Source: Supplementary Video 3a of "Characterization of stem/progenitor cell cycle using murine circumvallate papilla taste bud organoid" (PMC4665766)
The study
The authors grow three-dimensional organoids in Matrigel from mouse circumvallate papilla (taste) tissue, and use fluorescent reporter mice and live imaging to follow proliferation and the cell cycle of the stem/progenitor cells.

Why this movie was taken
It follows one organoid made from FUCCI2 transgenic mouse tissue in the early stage of culture, days 3–6, in full taste bud organoid medium. Nuclei report cell cycle phase: mCherry-hCdt1 (red) marks G1/G0, and is also kept by resting or differentiated cells; mVenus-hGem (green) marks S/G2/M. Both signals are lost around division, between M and G1. Confocal z-stacks (20x objective) were taken every 40 min and are shown as a single 3D rendering inside a gridded box; video 3b is the 2D version. The printed clock runs from 0:00:00 to about 62 h over 94 frames. Scale bar 50 µm.

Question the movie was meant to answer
How do the numbers and positions of cells in S/G2/M and in G1/G0 change over time in an early-stage organoid?

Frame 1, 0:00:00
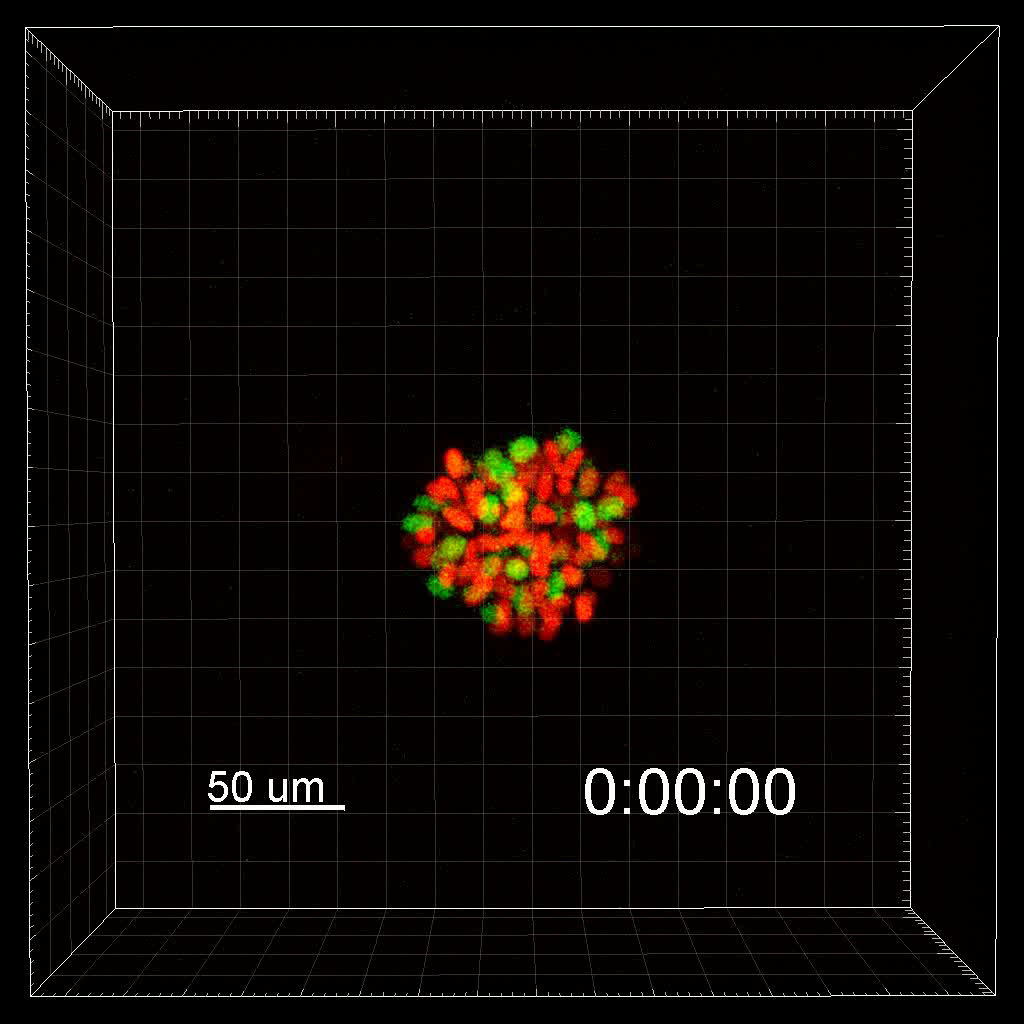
This organoid is a ball of epithelial cells grown in Matrigel from mouse circumvallate papilla. In the tongue, basal progenitors divide and supply both taste bud cells and the surrounding keratinocytes; in culture, niche factors in the medium keep such progenitors cycling. FUCCI2 reads each nucleus through timed proteolysis. SCF-Skp2 destroys mCherry-hCdt1 once S phase begins, and APC/C-Cdh1 destroys mVenus-hGem from late mitosis through G1, so each cell reports whether it has committed to replication. mCherry alone cannot separate a short G1 from quiescence or differentiation; only following a nucleus over time can. The movie asks how the balance and placement of these two states shift as the organoid grows.

At day 3 the organoid is already an established, asynchronous cluster, roughly 80–85 µm across with some 60–70 distinguishable nuclei. Most hold hCdt1, while perhaps a quarter to a third hold hGem, so a substantial minority are in S/G2/M. Many hGem nuclei lie at or near the rim, against the matrix, but others appear over the middle; in this projection those may sit on the near surface, so a peripheral proliferative zone is not yet established. Nuclei with both signals could be crossing G1/S, or simply overlap in depth.

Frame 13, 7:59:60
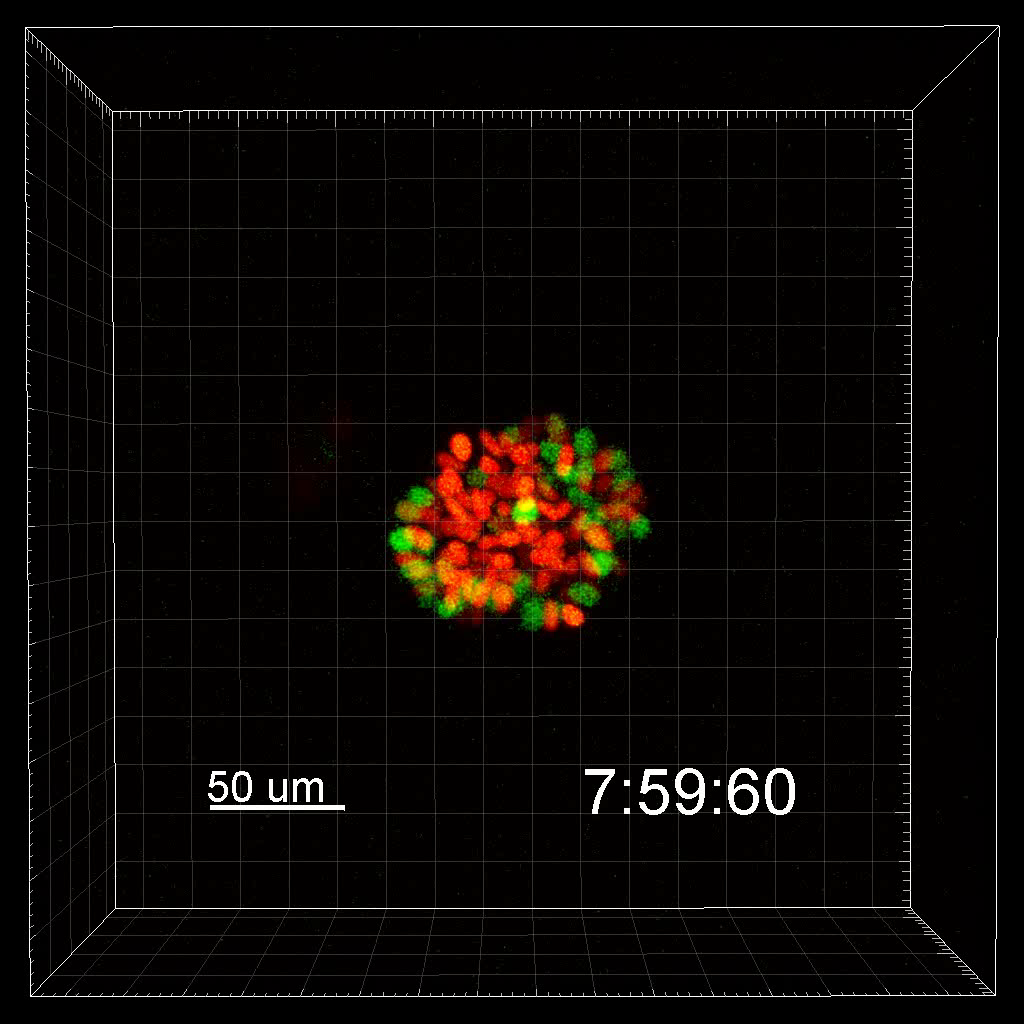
The organoid is still cycling, and its two cell states are beginning to sort by position. By 6:40–8:00 about three quarters of nuclei with hGem, in S/G2/M, lie along the rim, up from rather more than half at the start, while the interior is largely hCdt1-positive. Several hGem nuclei over the middle at the start are gone within about four hours. They may have divided and re-entered G1, or shifted as the cluster rearranged; no division can be followed clearly here. At the left rim, an hGem nucleus brightens and stays bright for hours, consistent with progress through S toward G2. Over the middle, one nucleus turns from mainly hCdt1 at 2:40 to strong hGem by 8:00, probably a G1/S crossing followed by S phase, though hCdt1-positive neighbours overlap it. Mixed nuclei along the lower left rim are probably crossing G1/S too.

This strengthens the case for a peripheral proliferative zone. In other lingual epithelial organoids, keratin 5/14-positive and Ki67-positive cells also sit at the outer periphery [PMC4783902]. Matrix contact probably sustains cycling there, but interior cells could simply be in G1. The organoid is about 10% wider, so net growth is modest.

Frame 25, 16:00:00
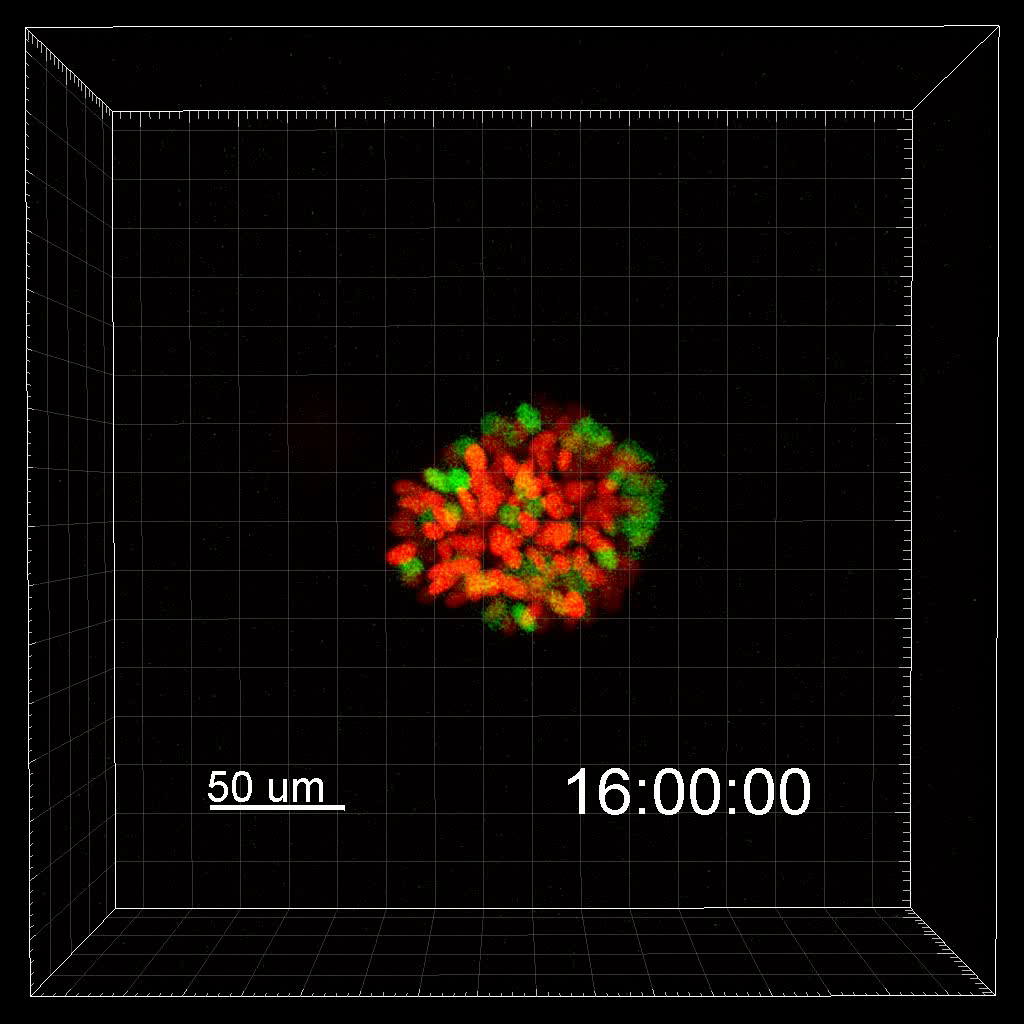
The organoid is turning over its cycling cells: one group leaves S/G2/M while others enter it, so the proliferating places along the rim change. Two exits look like divisions. The central hGem nucleus spreads into a dim, diffuse patch at 8:40 and is gone by 9:20. At the left rim, a nucleus bright and compact at 9:20 fills about twice the area at 10:00, roughly 16 by 13 µm and much dimmer, and is gone by 10:40. When the nuclear envelope breaks down, hGem spreads through the rounded cell before APC/C destroys it, so both cells were probably in mitosis, though no daughters are resolved. By 13:20 the left flank is largely hCdt1-positive.

The central nucleus took about six hours from its mixed signal at 2:40 to this swelling. That is probably a minimum for S and G2, because hGem must accumulate before it shows.

Around 12:00–13:20 hGem is at its sparsest, in about half the share of nuclei seen at 8:00; it then builds along the right rim, where several neighbours are positive by 16:00, probably newly in S phase. Other hGem nuclei appear over the middle, so the rim is a bias rather than an exclusive zone, with depth unresolved. The organoid is about 6% wider.

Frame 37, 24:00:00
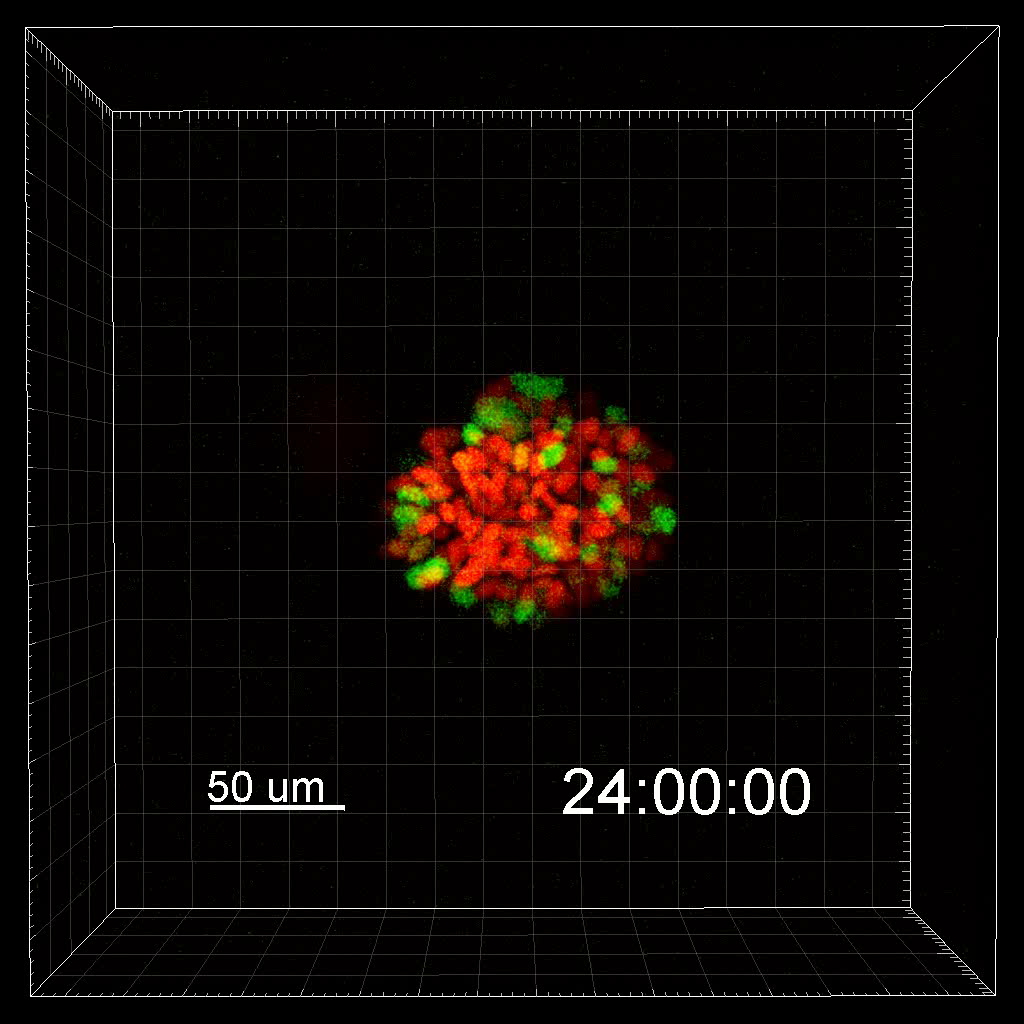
The organoid keeps rotating its cycling cells around the rim, and flanks that had gone quiet re-enter the cycle. The hGem group along the right rim spreads into diffuse patches at 18:40 and has mostly cleared by 20:00, leaving hCdt1-positive neighbours and one or two hGem nuclei. This repeats the swelling and loss seen at 8:40–10:40, so several of these cells probably went through mitosis into G1, although no daughters are resolved. From 20:00, hGem nuclei gather at the top and reappear on the left flank, which had largely lost hGem by 13:20. Some may be daughters returning to S after a short G1, which would argue against that flank being wholly resting; previously uncycled neighbours or cell movement could also explain it.

A right-rim nucleus swells to about 16 by 11 µm at 22:40. At 24:00 two nuclei that were compact at the top rim 40 minutes earlier are large and diffuse, and the rim bulges outward there, as rounding mitotic cells would make it. Scattered hGem nuclei also overlie the middle, so the rim remains a bias. The organoid is only about 5% wider, and hCdt1-positive cells still predominate.

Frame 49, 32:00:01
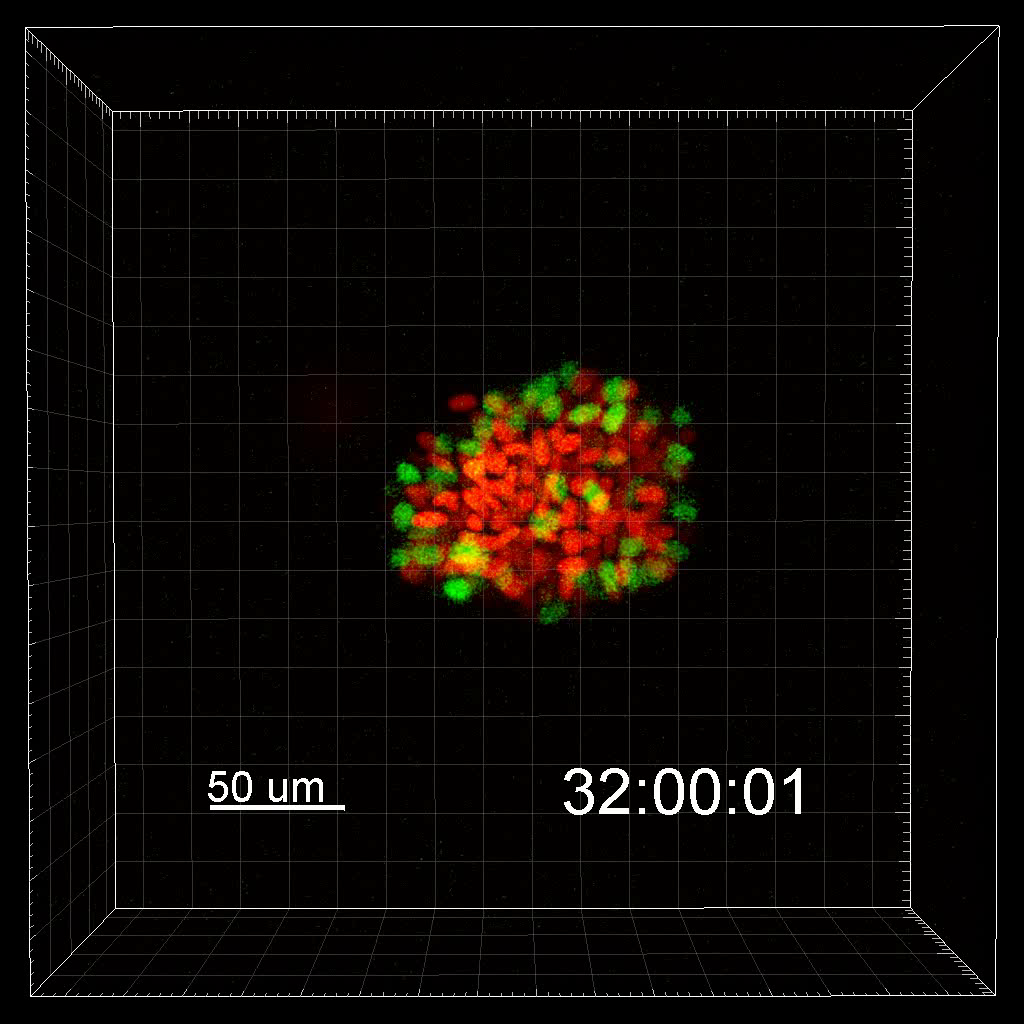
The organoid expands its cycling compartment, and S/G2/M cells come to occupy most of its margin at once, rather than one flank at a time. hGem nuclei rise from about 25:20, from under a quarter of visible nuclei to nearly a third, and by 28:00–29:20 they form a broken ring around a mainly hCdt1-positive interior. The ring covers about three quarters of the rim and persists to 32:00. Many rim cells probably entered S phase within a few hours of each other; some could be daughters of earlier divisions.

The matching optical section of this organoid (Video 3b) also shows hGem nuclei in the outermost layers around hCdt1-positive nuclei, so the ring is a real outer zone and not an effect of projection. hGem nuclei seen over the middle therefore probably lie mostly near the upper or lower surface.

The large, diffuse hGem patches at the top are gone by 24:40, and hGem builds again nearby from 26:00, which fits mitosis followed by hGem destruction. A similar patch at the lower left at 30:40 is gone by 31:20. Neither yields resolvable daughters. The organoid is only about 5% wider.

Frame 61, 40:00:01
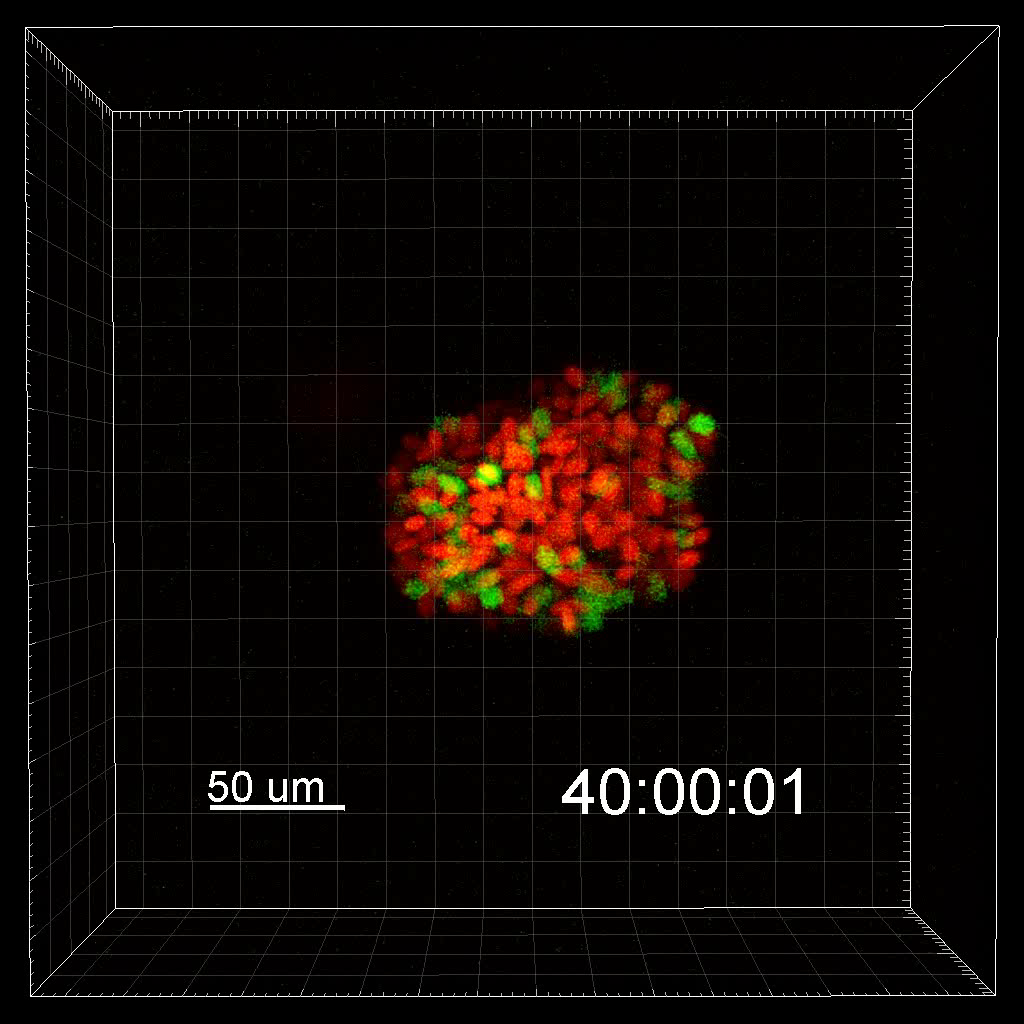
The organoid lets its S/G2/M ring lapse: much of the cohort that entered S phase around 24:00–29:20 is probably finishing division and returning to G1. hGem thins first along the top, persists on the left and right flanks to 36:00, and by 37:20 the right half is almost wholly hCdt1-positive. That is roughly 8–13 hours after the ring built up, plausible for S through M. Some exits again look mitotic: compact hGem nuclei at the upper right and lower left become diffuse at 32:40, another at the lower left at 35:20, and each is gone a frame later, without resolvable daughters.

Replacement begins before the clearing ends. Just inside the left flank, one nucleus is mostly hCdt1 at 35:20–36:00, mixed at 37:20 and strong in hGem by 40:00, while its hCdt1 fades. Its gradual change in nearly the same place makes this a clear G1/S transition, although hCdt1-positive neighbours partly overlap it. By 40:00 hGem nuclei have returned at the upper right and along the bottom, with several overlying the left interior, so the ring was a transient state rather than a fixed zone. The organoid is about 9% wider, with hCdt1-positive cells more dominant than at 32:00.

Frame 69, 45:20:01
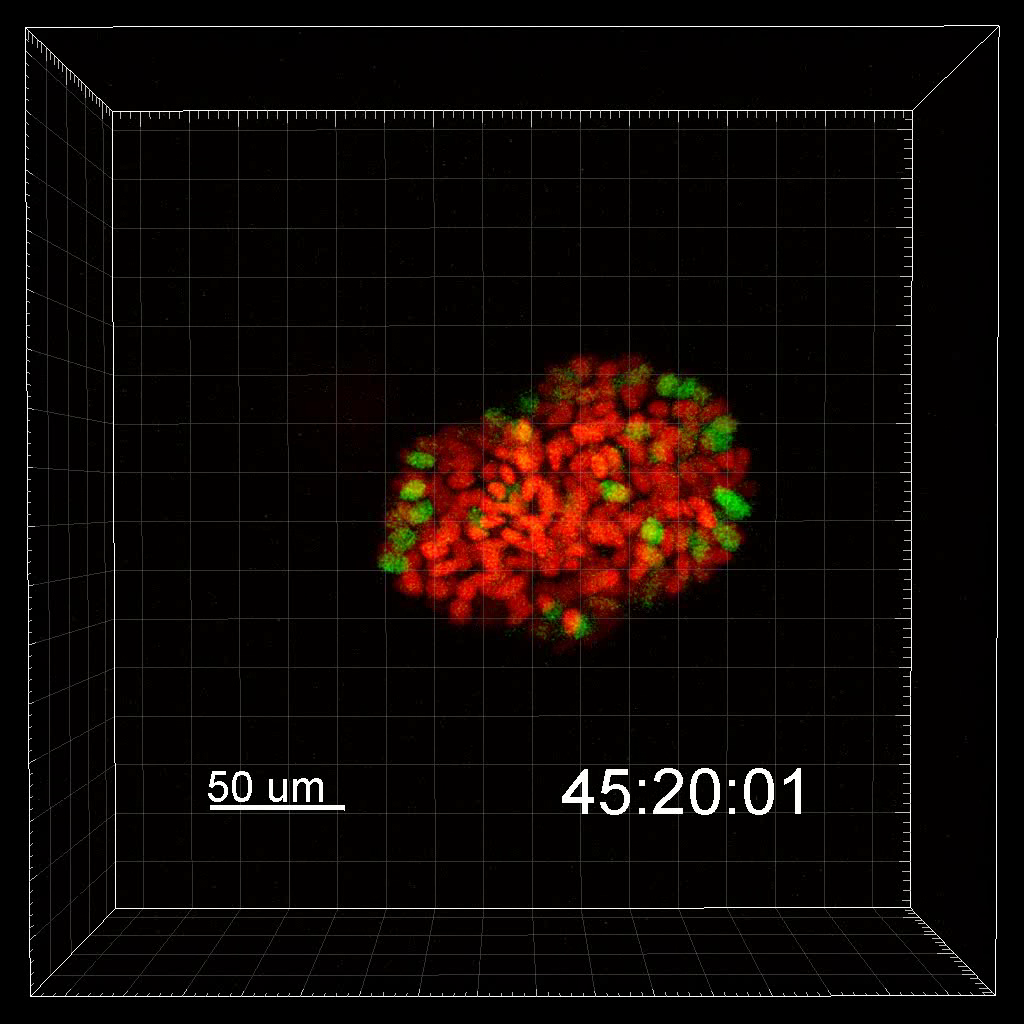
The organoid pushes its S/G2/M cells back to the margin, while the middle becomes almost wholly hCdt1-positive. hGem accumulates along the right rim by 42:00 and persists there, and a string of left-rim nuclei rises from dim at 43:20 to clear by 45:20, probably cells newly in S phase. Meanwhile most bright hGem nuclei over the left interior and at the lower left fade or disappear between 42:40 and 43:20. The hCdt1-positive nuclei around them keep their places, so most probably lost hGem by APC/C-driven destruction and were not carried out of view. The hGem share of visible nuclei falls from about a quarter at 41:20 to an eighth.

The nucleus followed through G1/S just inside the left flank is compact and bright at 42:00, diffuse at 42:40 and almost gone by 43:20. That completes a likely passage from G1 through S to mitosis, about seven hours after hGem began to rise, close to the six hours of the central nucleus earlier; daughters are hidden among its neighbours.

The left-central nuclei are slender and partly whorled, perhaps through tight packing or early epithelial ordering; no lumen is resolved. The organoid is about 11–13% wider, mostly rightward, its fastest widening so far, perhaps partly a shape change.

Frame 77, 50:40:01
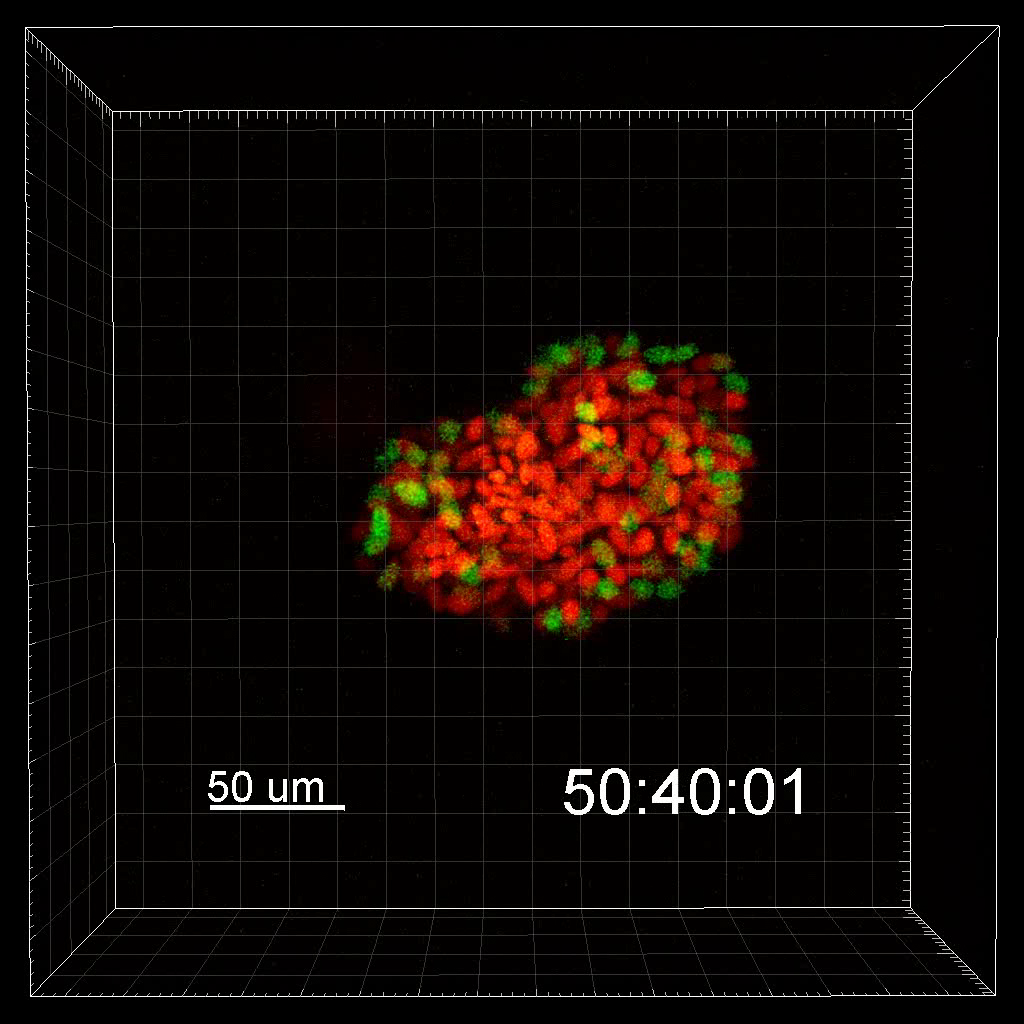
The organoid again gathers S/G2/M cells along its margin. hGem rises along the lower right by 47:20, then over the top from 48:00 and along the left flank, giving a broken ring by 50:40. This ring covers about half the rim and holds about a fifth of visible nuclei, so it is weaker than that of 28:00–32:00. Many rim progenitors may share a cycle of roughly a day, but the rim was also rich in hGem around 6:40, with a smaller rise near 41:20, so the timing is too irregular to establish a period.

At the upper right, bright hGem nuclei at 48:00–48:40 become a diffuse patch by 50:00 and largely disappear by 50:40. Two compact hGem nuclei overlying the middle at 46:00 do the same sooner: both are diffuse at 46:40 and gone by 47:20. Mitosis-like events are therefore not limited to the outline, though these cells may lie at the near surface. Just inside the left flank, a nucleus loses about half of its hCdt1 while gaining hGem from about 46:40 to 50:00, a clear passage from G1 into S phase.

The compact left-central nuclei stay hCdt1-positive, perhaps resting or differentiating, but a long G1 would look the same. The organoid widens about another 8%, mainly leftward, and the notch between its upper and left lobes deepens, suggesting uneven outward growth.

